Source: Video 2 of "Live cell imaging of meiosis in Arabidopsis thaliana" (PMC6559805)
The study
The authors set up confocal time-lapse imaging of male meiocytes inside intact anthers of isolated, living flower buds. They score cell shape, microtubule array, nucleus position, nucleolus position and chromatin over time, in wild type and in a meiotic cyclin mutant (tam).

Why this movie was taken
It is a closer look, at 5 min intervals, at part of the first meiotic division in wild-type male meiocytes, to catch steps too brief for slower sampling. Magenta is tubulin tagged with RFP (microtubules); in the wild-type line this should be TagRFP:TUB4. Green is the meiotic cohesin subunit REC8 fused to GFP, which is made only in meiocytes and marks chromosomes. The nucleus is read as the area without microtubules. Single panel; one focal plane was chosen per time point from a z-stack, and drift was corrected. The printed clock runs from 0 to 140 min, counted within the movie. Scale bar 10 µm. The caption does not identify the bright spots along the top edge.

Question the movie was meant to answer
How do the nucleus, microtubules and REC8 signal change in each meiocyte over this period, when, and how alike is the timing between neighbouring cells?

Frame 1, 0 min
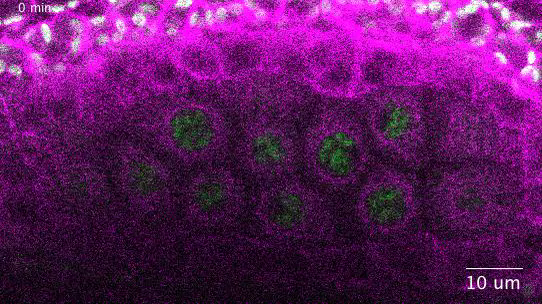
This is one lobe of a living anther, where male meiocytes, the cells that will each form four haploid spores, lie enclosed by the tapetum and outer wall layers. About ten meiocytes can be recognised by REC8, the cohesin that holds sister chromatids together along the chromosome axes. The dark gaps between them are probably callose-rich walls, which in Arabidopsis separate meiocytes at this stage. The strongly tubulin-labelled somatic cells flank them, and the bright bodies in the outermost layer are probably autofluorescent chloroplasts.

In meiosis I, the nuclear envelope breaks down, microtubules build a spindle, and homologues separate once separase cleaves REC8 on the chromosome arms; centromeric REC8 is protected until meiosis II. Sampling every 5 min should show the order of these steps and whether neighbours take them together.

For now the meiocytes are still in prophase I, probably late. REC8 forms patchy, thread-like clumps confined to a rounded, central nucleus, and tubulin surrounds that nucleus as a diffuse ring, clearest in the best-focused cells. The nucleus still excludes microtubules, so its envelope is presumably intact, and no cell has a spindle. The neighbours look alike in stage; their unequal REC8 brightness may only reflect how each nucleus sits in the focal plane.

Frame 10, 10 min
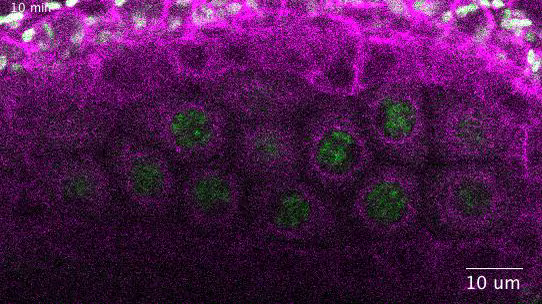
The meiocytes remain in late prophase I: after 10 min every recognisable nucleus still holds its REC8 inside a rounded area that excludes tubulin, so no envelope has visibly broken down and no spindle has begun. The microtubules lie around the nucleus. The rim hugging the nuclear surface looks somewhat crisper in the best-focused cells, which could mean that microtubules are gathering at the envelope, where they would be well placed to capture chromosomes once it opens. The gain is small, though, and a shift in focal plane could explain it, as it probably does for the extra meiocyte now faintly showing REC8 at one end of the row.

REC8 stays patchy, with no general loss, so there is no sign yet of arm cohesin being cleaved. In the brightest central nucleus, REC8 leaves a dark pocket to one side, within the tubulin rim. This is probably the nucleolus, which chromosome axes largely avoid. The neighbours still share one stage.

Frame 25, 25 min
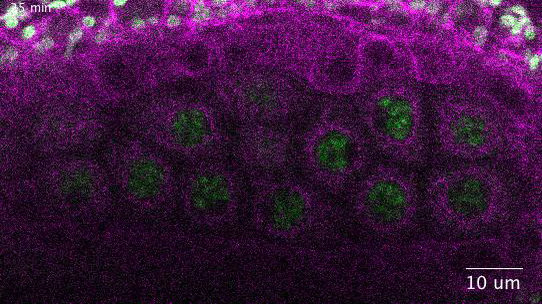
The meiocytes hold in late prophase I: 25 min in, every clear nucleus still confines REC8 to a compact area ringed by tubulin, with no spindle and no sign of envelope breakdown. Microtubules surround the nucleus on all sides. In Arabidopsis meiocytes, this full ring follows an earlier one-sided array and precedes envelope breakdown, so the cells are probably waiting for rising cyclin-dependent kinase activity. The rim has not sharpened steadily, which weakens my earlier hint of microtubules gathering at the envelope.

Inside the nuclei, REC8-marked chromosomes remain clumped. The brightest central nucleus and the bright nucleus beside the tapetum each keep a dark pocket against one side, within the tubulin ring. Both pockets have held their place since the start, which a changing optical section would hardly produce, so each is probably a nucleolus lying at the nuclear edge and avoided by the chromosome axes. Somatic cell outlines do change, so different optical sections probably explain the unequal REC8 changes between neighbours. No cell has pulled ahead.

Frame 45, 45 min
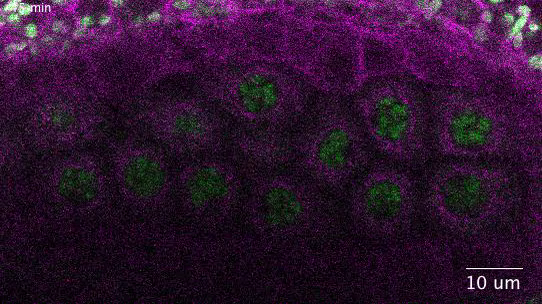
The meiocytes are still in late prophase I at 45 min. Each clear nucleus keeps REC8 in a compact, tubulin-free area with microtubules around it, and no cell has built a spindle. The perinuclear ring has therefore lasted at least 45 min in the cells that stayed in view, a sustained state that is probably held until cyclin-dependent kinase activity rises far enough to open the envelope.

REC8 strengthens gradually in the meiocyte beneath the tapetum and in the one at the row's end, while it fades in another upper-row cell. Such opposite changes, as tapetal outlines also blur, fit nuclei moving through the optical section better than cohesin being made or cleaved.

In the bright nucleus beside the tapetum, the side pocket stays clear until 30-35 min and is nearly gone by 45 min, while the REC8 clump beside it merges into a more even outline. The nucleolus may be shrinking or the nucleus turning, but the central nucleus keeps its pocket, now seen as a notch in a narrower profile, so this is not a shared loss of nucleoli. The neighbours remain in step.

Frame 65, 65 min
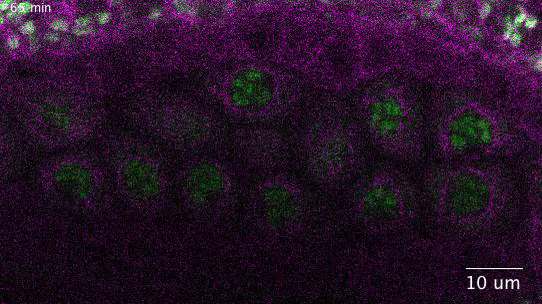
The meiocytes are still in late prophase I at 65 min, but their chromosomes may be condensing further. Of the three brightest nuclei, those nearest the tapetum, the middle one shows it best, with its patchy REC8 resolving into a few separate lumps with darker gaps by about 60 min. Progress toward diakinesis, when the five bivalents shorten and separate, would produce this, although the lumps are too blurred to count and a different optical section could contribute. In the other two the lumps do not yet stand out more strongly from the gaps, so condensation has not visibly advanced everywhere.

The tubulin rim stands out more closely around the nucleus beneath the tapetum and the one at the row's end, so microtubules may be gathering at the envelope there. Nuclei in clear focus still exclude them, and no spindle has formed.

The central meiocyte loses nearly all its REC8 signal over 20 min. Its nuclear profile shrinks as it fades, while hazy tubulin remains and no division figure appears, so its nucleus has probably left the optical section. The narrowing I noted at 45 min was probably the start of this, rather than chromosomes turning.

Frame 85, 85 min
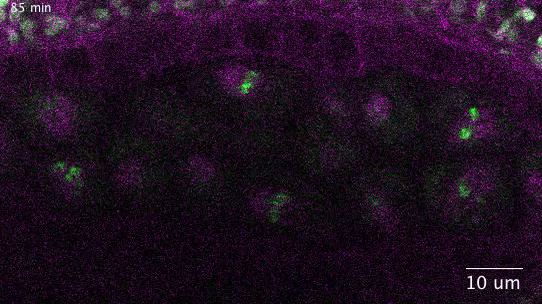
The meiocytes break down their nuclear envelopes and build the first meiotic spindle, a switch that takes only 5-10 min per cell after more than an hour of apparent waiting. At 70 min the upper cell at the row's end resolves REC8 into three separate lumps, supporting diakinesis. Its tubulin ring still stands, but tubulin inside it has risen from about half to about 70% of the perinuclear level, so the envelope may already be leaking; the lower central cell shows similar early signs. By 75 min both rings are gone, and microtubules fill the former nuclear space around compact REC8 bodies, probably bivalents.

GFP in the cytoplasm does not measurably rise at this step, so little unbound cohesin seems to escape. Arabidopsis chromosomes shed much of their REC8 earlier, in diplotene and diakinesis (PMC4102442). The bright bodies retain REC8, so homologues are probably still joined. Beneath the tapetum, these bodies form a short row across the tubulin mass by 80-85 min, suggesting metaphase I alignment. Cells showing tubulin without REC8 may simply be cut away from their chromosomes.

Neighbours are close but not simultaneous: most cells switch by 75 min, those at the opposite end by 80-85 min. A shared signal with local delays could explain this.

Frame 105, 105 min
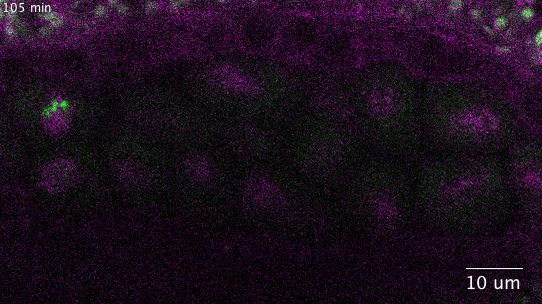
The meiocytes pass from metaphase I into anaphase I, apparently as separase cleaves arm REC8. Up to 95 min, compact REC8 bodies remain on the spindles; in the lower cell at the row's end, one sits midway along a now narrow, spindle-like tubulin array. By 100 min, REC8 bodies have vanished from both cells there, the one beneath the tapetum and the lower central one, within a single 5 min step. In the same step GFP in their cytoplasm rises by about a fifth to a third. Neighbours whose chromosomes lay out of section show a rise too, while the opposite-end cells keep REC8 and show none. Loss of focus or bleaching would not do this; REC8, or a fragment carrying GFP, is probably released from the chromosomes.

The opposite end follows: its lower cell loses REC8 by 105 min, again with a rise in cytoplasmic GFP, while its upper cell still carries a REC8 band toward one side of its tubulin. Two leading cells showed the same off-centre band before anaphase, so the section probably cuts only part of the spindle. Each cell runs about 25 min from ring collapse to REC8 loss.

Homologues should now be separating along the elongated arrays, though the chromosomes are no longer marked. In a faster recording from the same study, faint REC8 dots remain at centromeres; here they are probably too faint to see.

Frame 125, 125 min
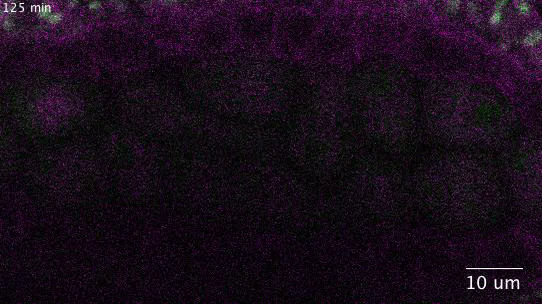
The meiocytes leave anaphase I and enter telophase I, dismantling their spindles and starting to rebuild nuclei. The last REC8 band, in the upper opposite-end cell, disappears by 110 min as its cytoplasmic GFP rises. That puts its arm cohesin loss about 10 min behind the first cells, yet again about 25 min after its own envelope breakdown, so this cell started late rather than dividing slowly.

Spindle tubulin broadens into hazy masses from 110 to 115 min, then spreads and dims through most meiocytes by 120-125 min. In several cells the surrounding tubulin rises against the tapetum as the spindle fades, so microtubule disassembly, probably as kinase activity falls, explains this better than bleaching alone. Part of the broad array may be microtubules kept between the separated chromosome sets. The late upper cell keeps a compact array longest.

In the upper cell at the row's end, a rounded tubulin-free pocket, hinted at by 110 min, is clear at 120 min and fills with diffuse GFP signal by 125 min. It is probably a daughter nucleus whose new envelope excludes microtubules and imports GFP-tagged REC8 or its fragments from the cytoplasm. Its sister is not distinct, probably out of section. Fainter tubulin-poor pockets, not yet clearly filled, appear from about 115 min in the neighbouring upper cell and a central one. No dividing wall is visible; Arabidopsis normally delays cytokinesis until after meiosis II.

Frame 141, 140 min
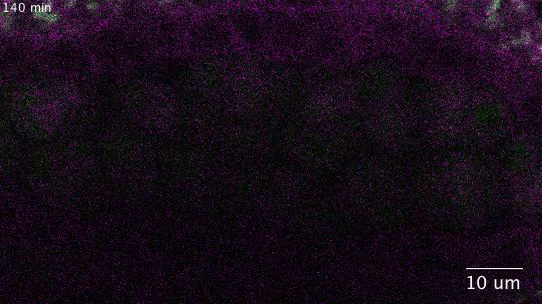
The meiocytes rebuild daughter nuclei after the first division, reaching late telophase I or the brief interkinesis before meiosis II. In the upper cell at the row's end, the rounded, tubulin-poor pocket keeps its diffuse GFP signal through all 15 min, which supports a re-formed nucleus. Others fill more faintly. A pocket just beside the row's end gains GFP by about 130 min, and the tubulin-poor pocket in the neighbouring upper cell does so by 135 min; weaker ones show in the cell beneath the tapetum, in a central cell and toward the opposite end. Import of the REC8-GFP, or GFP-bearing fragment, that dispersed at anaphase could fill them, as could newly made protein; none of these would mean that arm cohesion has returned.

The late upper cell at the opposite end still holds the strongest central tubulin mass, looser and somewhat dimmer by 140 min, so it still trails its neighbours. Elsewhere microtubules remain a faint haze, probably including arrays between sister nuclei, but the signal is too weak to resolve them or pair the nuclei. No second spindle or dividing wall is visible.

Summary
Male meiocytes in one anther lobe leave late prophase I, complete the first division and begin rebuilding nuclei. Up to about 65-70 min, REC8-marked chromosomes stay in a central nucleus ringed by microtubules, and in some cells resolve into separate lumps, probably by condensing toward diakinesis. A rapid switch follows, probably driven by rising cyclin-dependent kinase activity: nuclear envelopes break down between 70 and 85 min, and microtubules enter the nuclear space and build spindles around compact REC8 bodies, probably bivalents. About 25 min after its own breakdown, each clearly followed cell loses its REC8 bodies within one 5 min step, mostly by 100 min and by 110 min in the last cell. Cytoplasmic GFP rises by about a fifth in the same step, so REC8 or a fragment is probably released. Separase cleaving arm cohesin, which frees homologues to separate, is the likely cause. From 110 to 125 min the spindles broaden and dim. From about 115 to 140 min, rounded tubulin-poor pockets appear and some fill with diffuse GFP signal, probably daughter nuclei. Neither a dividing wall nor a second spindle is visible.

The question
The movie answers this partly. It clearly shows central nuclei inside full microtubule rings (0-65 min), envelope breakdown and spindle assembly (70-85 min), and the loss of compact REC8 bodies (95-110 min). Neighbours follow the same order, with starts spread over about 10-15 min. REC8 loss spreads over about 10 min, and the latest cell still holds a REC8 band at 105 min. The interval from ring collapse to REC8 loss is about 25 min in six cells, so neighbours differ in when they start more than in how fast they divide. Homologue separation is not shown, because the chromosomes lose their marker as it should begin. Daughter nuclei and the telophase microtubule arrays are only partly resolved (115-140 min), as signal fades and some cells leave the section, so timing cannot be scored in every meiocyte.

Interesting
1. Timing may depend on position along the lobe. Cells from the centre to one end switch almost together, and those at the opposite end lag by 5-10 min at both envelope breakdown and REC8 loss. A signal travelling through cytoplasmic channels, or a developmental difference, could cause this. Confidence is low to moderate, with one lobe and few cells. Mapping onset times in 3D across many lobes, and blocking those channels, would test it.

2. The time from envelope breakdown to REC8 loss looks nearly constant, even in the latest cell. This suggests a cell-autonomous timer, or a spindle checkpoint that is satisfied at a similar pace, once each cell has started. The off-centre REC8 band in the late cell is not evidence of delay, since two leading cells show one too. Confidence is moderate, because 5 min sampling allows 20-30 min. Faster imaging with kinetochore markers, in wild type and checkpoint mutants, would test it.

3. GFP spreads into the cytoplasm as REC8 leaves the chromosomes, then diffuse signal fills presumed daughter nuclei. A GFP-bearing cleavage fragment or released REC8 could do both; new protein could also fill the nuclei. Confidence is moderate for the signals and low for their source. Photoconvertible REC8, a separase-resistant version and a nuclear envelope marker would help separate these.

